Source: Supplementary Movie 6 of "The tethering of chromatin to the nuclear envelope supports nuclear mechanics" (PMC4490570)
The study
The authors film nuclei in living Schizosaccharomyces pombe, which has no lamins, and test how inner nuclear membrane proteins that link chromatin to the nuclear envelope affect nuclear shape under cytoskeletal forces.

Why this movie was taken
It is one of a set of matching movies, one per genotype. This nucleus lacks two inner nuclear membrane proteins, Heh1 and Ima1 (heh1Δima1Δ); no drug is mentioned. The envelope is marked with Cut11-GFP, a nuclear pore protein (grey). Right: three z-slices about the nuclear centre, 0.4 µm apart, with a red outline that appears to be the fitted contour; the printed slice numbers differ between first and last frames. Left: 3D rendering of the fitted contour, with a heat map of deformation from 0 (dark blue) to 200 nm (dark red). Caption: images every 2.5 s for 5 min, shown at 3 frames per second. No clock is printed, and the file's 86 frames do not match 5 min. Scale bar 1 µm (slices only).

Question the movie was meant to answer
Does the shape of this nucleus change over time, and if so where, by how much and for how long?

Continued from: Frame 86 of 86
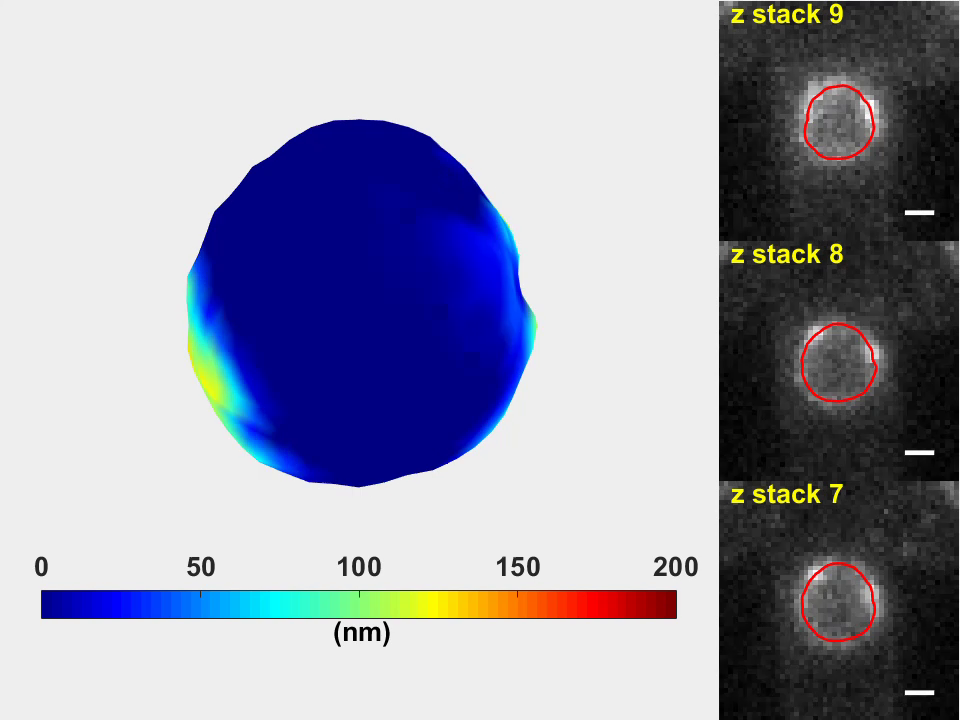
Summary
The interphase-like nucleus of this lamin-free yeast is a closed membrane bag. From other work, microtubules load it and chromatin tethered by Heh1 (also called Lem2), Ima1 and Man1 helps it spring back (PMC6829894); neither microtubules nor chromatin is labelled here. Without Heh1 and Ima1, its envelope fluctuated throughout, with local deformations reaching the 200 nm top of the scale. These began at the two ends (frames 1–8), moved to diagonal shoulders (frame 13), held at the nearer end (frames 18–34), recurred at its opposite shoulder (frames 44–55 and 64–72), and finished on the flanks (frames 80–86). Most of the surface relaxed repeatedly, near frames 8, 15, 23, 44, 50 and 61, and again near 75, so some restoring stiffness probably remains.

A slower change runs beneath this. The nucleus rounded from about 2.1 by 3.05 µm at frame 1 to about 2.5 by 2.65 µm in slice 8 at frame 86, with much of it by frame 13, a partial re-elongation near frames 20–30, and a slow decline after. Times are in frames because no clock is shown.

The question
The movie mostly answers it. The nucleus changes shape at its ends, shoulders and flanks, with peaks up to about 200 nm. Many peaks last one or two frames, but raised sites persist longer: about 12 frames at the far shoulder (3–14), 17 at the nearer tip (18–34, above about 50 nm), 12 and then 9 at its opposite shoulder (44–55, 64–72). If each frame is one 2.5 s time point, these are roughly 20–40 s, but the frame count leaves this uncertain. No local bulge was permanent.

Against the matching wild-type movie (Supplementary Movie 1), this nucleus deforms about twice as much: the median peak per frame is about 115 nm against 70 nm, and the mean score around the rim 40 nm against 20 nm. It is still higher over the second half, after most of the rounding. The longest raised runs are less different between them, so these two movies support larger deformation better than longer deformation. This is one nucleus per genotype. A review of the field reports that nuclei lacking both proteins show the most pronounced and lasting deformations (PMC6829894). Single-frame steps remain insecure, because many are near the resolution of the images (about 0.16 µm) and small shifts of the nucleus add to the score.

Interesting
The nucleus rounds over the movie in all the followed slices and in the Cut11-GFP rim itself, not just the fitted contour (frames 1, 13, 86). The map appears to score outward distance from the nucleus's average outline, so the early high values at both ends partly record this initial elongation. Over the same time slice 9 shrinks and slice 7 grows relative to slice 8, so the nucleus probably also drifts along the viewing axis. Axial load may ease, or the elongated nucleus may rotate or move through the slices. I am sure of the outline change, not its cause. Full-depth volumes with labelled microtubules would separate these.

Compact bright Cut11-GFP patches lie on both flanks toward the nearer end (frames 36, 56, 86), with a recurrent notch beside one. They could be pore clusters marking a locally stiff or tethered site. They are not good markers of the spindle pole body: pores are normally sparse around it, and Heh1/Lem2 helps keep them away (PMC8967992). The same study finds fewer pores over the nucleolus, so the dimmer rim could be the nucleolar side. Confidence is low, since bright signal may steer the fit. Co-imaging a second pore protein, a spindle pole body marker, a nucleolar marker and an independent membrane marker would test this.

Near-global relaxations repeat, sometimes alongside small nuclear shifts (frames 43–44). Microtubule release might cause both, or movement might create part of the score. Confidence is low. Labelled tubulin, microtubule depolymerisation and drift-corrected contours would distinguish them.

